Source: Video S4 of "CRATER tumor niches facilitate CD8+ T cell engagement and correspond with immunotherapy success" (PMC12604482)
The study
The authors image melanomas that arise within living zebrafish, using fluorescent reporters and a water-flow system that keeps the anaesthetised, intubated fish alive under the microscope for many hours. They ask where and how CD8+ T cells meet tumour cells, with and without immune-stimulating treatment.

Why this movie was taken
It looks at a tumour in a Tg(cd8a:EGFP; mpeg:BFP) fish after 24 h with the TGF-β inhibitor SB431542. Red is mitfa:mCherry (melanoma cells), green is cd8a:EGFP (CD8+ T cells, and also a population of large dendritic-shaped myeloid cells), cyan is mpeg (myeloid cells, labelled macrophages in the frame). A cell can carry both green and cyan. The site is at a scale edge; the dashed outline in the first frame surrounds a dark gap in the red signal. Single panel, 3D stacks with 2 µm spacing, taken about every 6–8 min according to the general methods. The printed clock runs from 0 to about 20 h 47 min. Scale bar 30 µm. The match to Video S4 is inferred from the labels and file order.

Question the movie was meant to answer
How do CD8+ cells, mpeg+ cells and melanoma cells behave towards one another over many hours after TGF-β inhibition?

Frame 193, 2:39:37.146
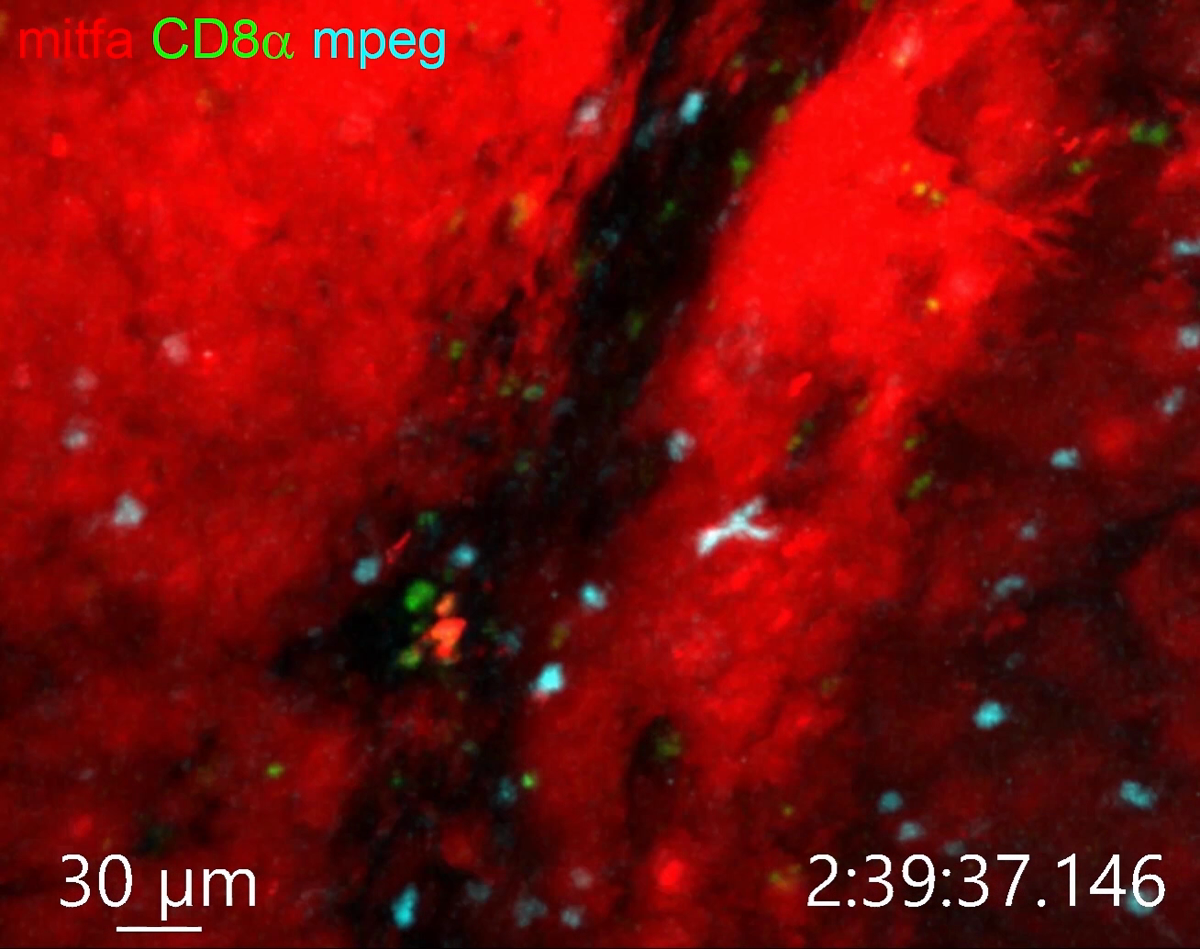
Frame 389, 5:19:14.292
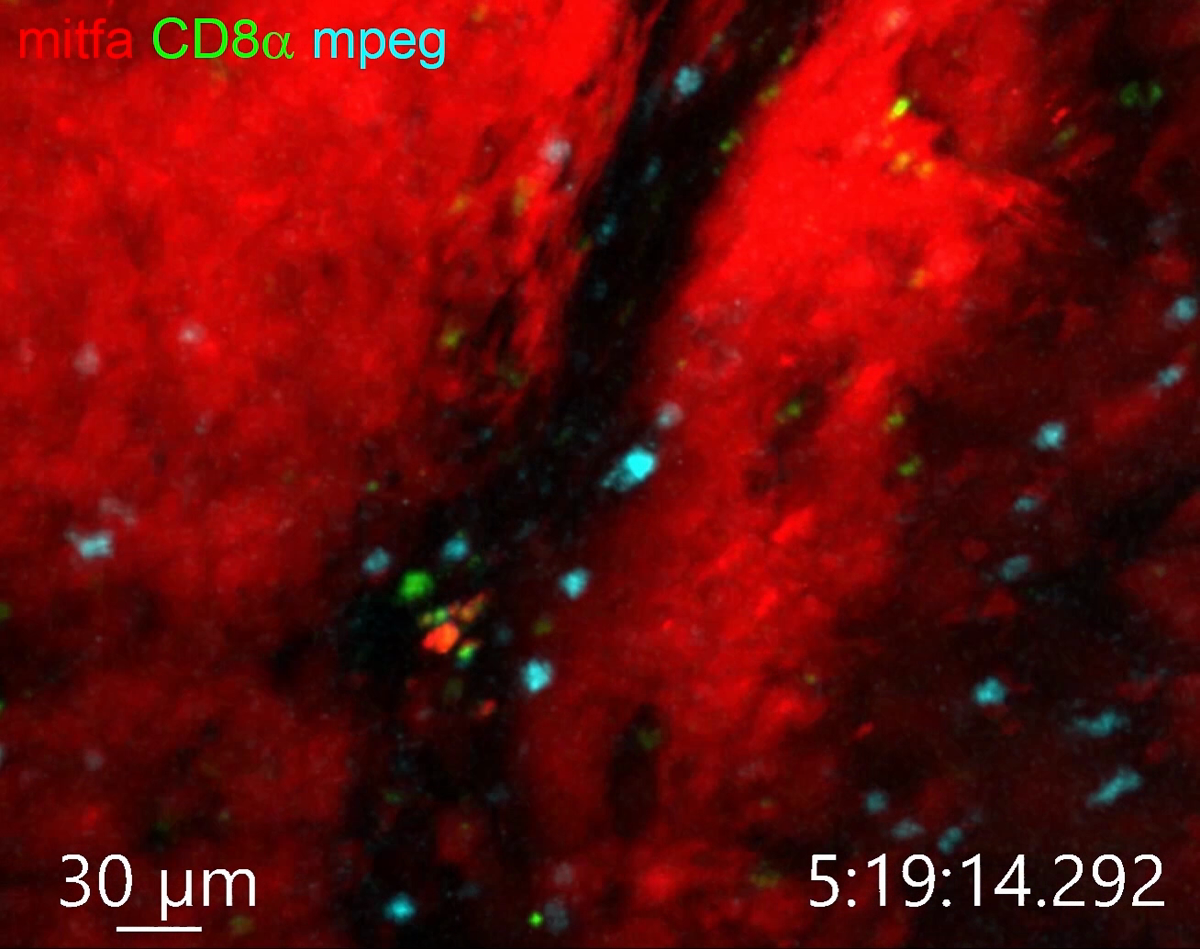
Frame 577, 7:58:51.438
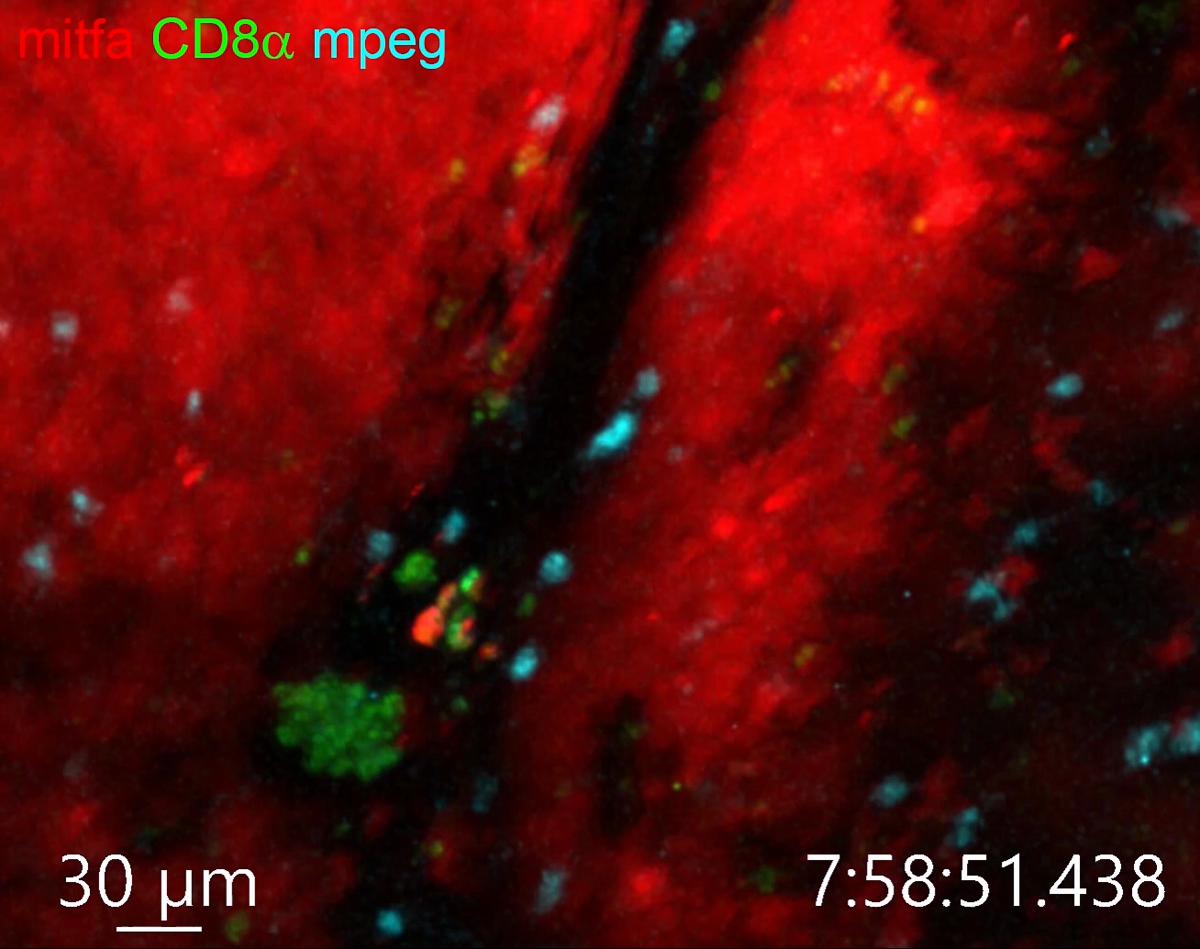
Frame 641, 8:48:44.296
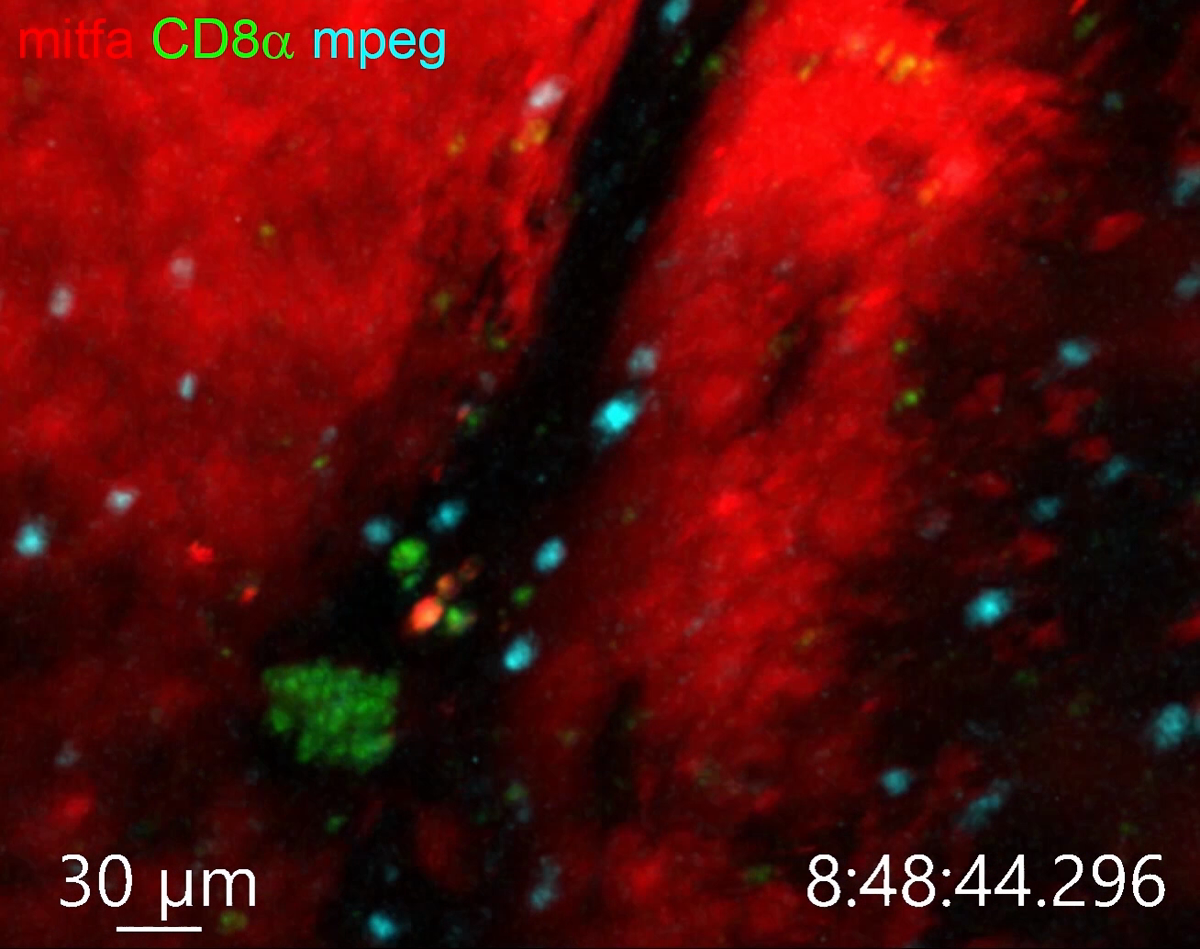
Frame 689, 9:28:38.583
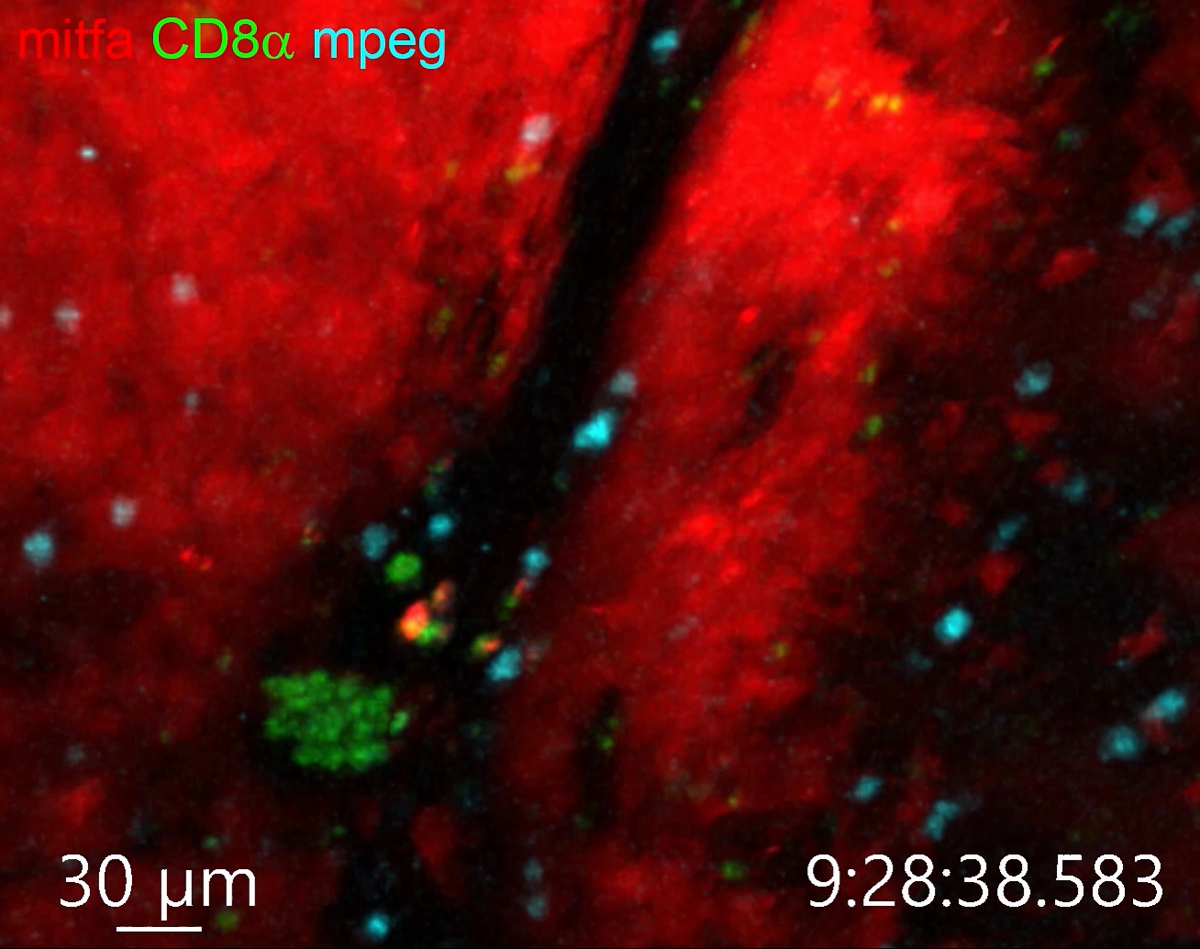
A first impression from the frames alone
The large CD8+ body labelled DC appears complete within one 10-min interval as the mitfa signal beneath it falls. Seen: the body is absent at 5:29 and present at full size, about 45 µm, at 5:39, while mitfa signal at its site drops by about three quarters and tumour farther off is unchanged. Inference: a cell this large either slid in fast over the tumour, rose from another depth, or landed on the skin from outside. Loss of mitfa in the same interval suggests shading or displacement, not killing. The entry route matters because all later sampling claims depend on whether it lies in the tumour or on top of it.

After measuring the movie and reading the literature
Large green immune body arrives suddenly, dimming tumour
In one living zebrafish melanoma, a 40-µm green body labelled as a dendritic cell appears between two images ten minutes apart while the tumour signal under and beside it drops, most likely because it lies over the tumour and shades it rather than because tumour was lost.

What cannot be tested comes first: this is a projection, so depth is unseen, and there is one arrival in one fish.

Over twenty hours the movie follows a pocket at a scale edge where a few CD8+ cells work on a melanoma cell. Between 5:29 and 5:39 a large green body, labelled a CD8+ dendritic cell, is suddenly there. The jump is real: the body is absent in 0-of-34 fashion from all earlier time points (none shows it), green at the site was at background in the seven checked most closely, no image is missing, and focus and neighbouring cells are ordinary. It measures 42 by 36 µm, then spreads by about 65% over hours.

In the same step tumour signal inside its outline falls by 71-79%, while two distant regions change by 2% or less. The dimming fades over 15-20 µm to the left and below; above and to the right, where little red existed, it is weak. Of 14 dimmed patches near the edge, 12 keep their tumour pattern and 10 also stay in register with the field. That favours a shadow. But two patches shift outward by about 3 µm, two lose their pattern, and only two of seven directly beneath keep it. Some pressing aside is therefore likely, and shading as the main cause is put at 65%. Killing would not act with a smooth halo in ten minutes.

A shadow implies that the body lies above the tumour; this is inferred. In the one side-view movie, 17 of 19 large detections, a few bodies seen repeatedly under another treatment, ride 23-45 µm above the red surface, and Figure S2L places one such cell above a pocket. How this body arrived is untested. Crawling in from beyond the crop needs at least 9 µm/min, against 1.3-1.8 µm/min for Langerhans-cell centrosomes, though other leukocytes may be faster. Descent from overlying skin or settling from water remain possible.

Identity is less secure than the label. Blue-to-green ratio equals that of CD8+ T cells, Figure S3P shows only faint mpeg speckle, and it lacks the long dendrites of Figure S1H. It resembles an object called a T-cell cluster. Debris is less likely but not excluded: it has the EGFP signature and spreads, yet barely moves.

The nearest paper is the source itself. It reports the body and its later contact with the fragment; its snapshots start at 6h29, and the passages searched mention neither arrival nor dimming. What is left is a caution for this movie: contact in projection need not be contact inside the tumour, and the dark patch under this body should not be read as tumour loss. Raw slices would settle it.

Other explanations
1. Displacement or indentation as main cause: ~25%. For: pattern lost in 5 of 7 patches under the body, 2 of 14 edge patches shifted outward, 2-3 µm field shift in the same step. Against: no bright rim, 10 of 14 edge patches in register.
2. Focus or stage shift revealing a body already present: ~8%. Against: other cells, sharpness, step correlations ordinary. A body just above the top plane cannot be excluded.
3. Rise from below through tumour: ~10%. For: depth is unseen. Against: a deeper body should not shade red above it; no precursor glow in 7 of 7 earlier time points.
4. Fast lateral crawl over the surface: ~10%; compatible with shading; speed argument against.
5. Tumour killing: <3%; immediate, smooth halo.
6. Splice or rendering artefact: <3%; neighbours continuous, halo exceeds the outline.
7. Inert autofluorescent debris: ~10%. For: sudden, cobbled, nearly immobile; late texture correlation (0.34 at lag 32) is within the rotated-patch chance range (0.14-0.36). Against: blue/green 0.147-0.179 over 4 time points matches T cells (0.18-0.19), red very low, it spreads and brightens.
8. Identity a clump of EGFP+ cells rather than one DC: ~30%. For: texture elements ~6-7 µm apart and Fig. S3M 1a resembles it. Against: only 4 T cells were sized (3.6-11.7 µm), so the spacing is not decisive.
Percentages cover cause, route and identity separately and do not add up to 100.

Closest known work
PMC12604482 (source; passages and figures opened) is nearest: same body, and large CD8+ cells above tumour (S2L, side view). Left as new: the one-step arrival and the halo of dimming, each seen once.
PMC12516128 (opened, passages): adult zebrafish mpeg+ Langerhans cells move and engulf debris; MTOC 1.3-1.8 µm/min. Same skin and a related cell class; no tumour or arrival.
PMC10110399 (opened, passages): Langerhans cells engulf axon debris in adult zebrafish skin; no CD8 reporter or tumour.
PMC6017808, PMC5326745 (search results only): Langerhans cell origin; particle uptake from water by zebrafish mucosal APCs.
No paper on an overlying immune cell shading tumour signal was found in 7 searches, a thin search.

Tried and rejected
Red phase correlation gave y shifts fixed near zero, so body-versus-tissue parallax from it was discarded; local patch matching replaced it. First single-patch displacement test overlapped annotation (left1 correlation 0.23, belowleft ratio 1.26) and was redone as a grid excluding text. Parallax depth: not obtained. Blue/green as an mpeg test: body 0.147-0.179, T cells 0.18-0.19, mpeg cells 1.02, so no mpeg above T-cell level in this display; display threshold and compression prevent calling it negative. My first draft gave side-view widths as 30-45 µm and heights as 30-45 µm; the tabulated ranges are 23-45 µm for both, corrected here. Not tested: shadow under the supplement-13 bodies in the top view. Supplement-14 not opened.

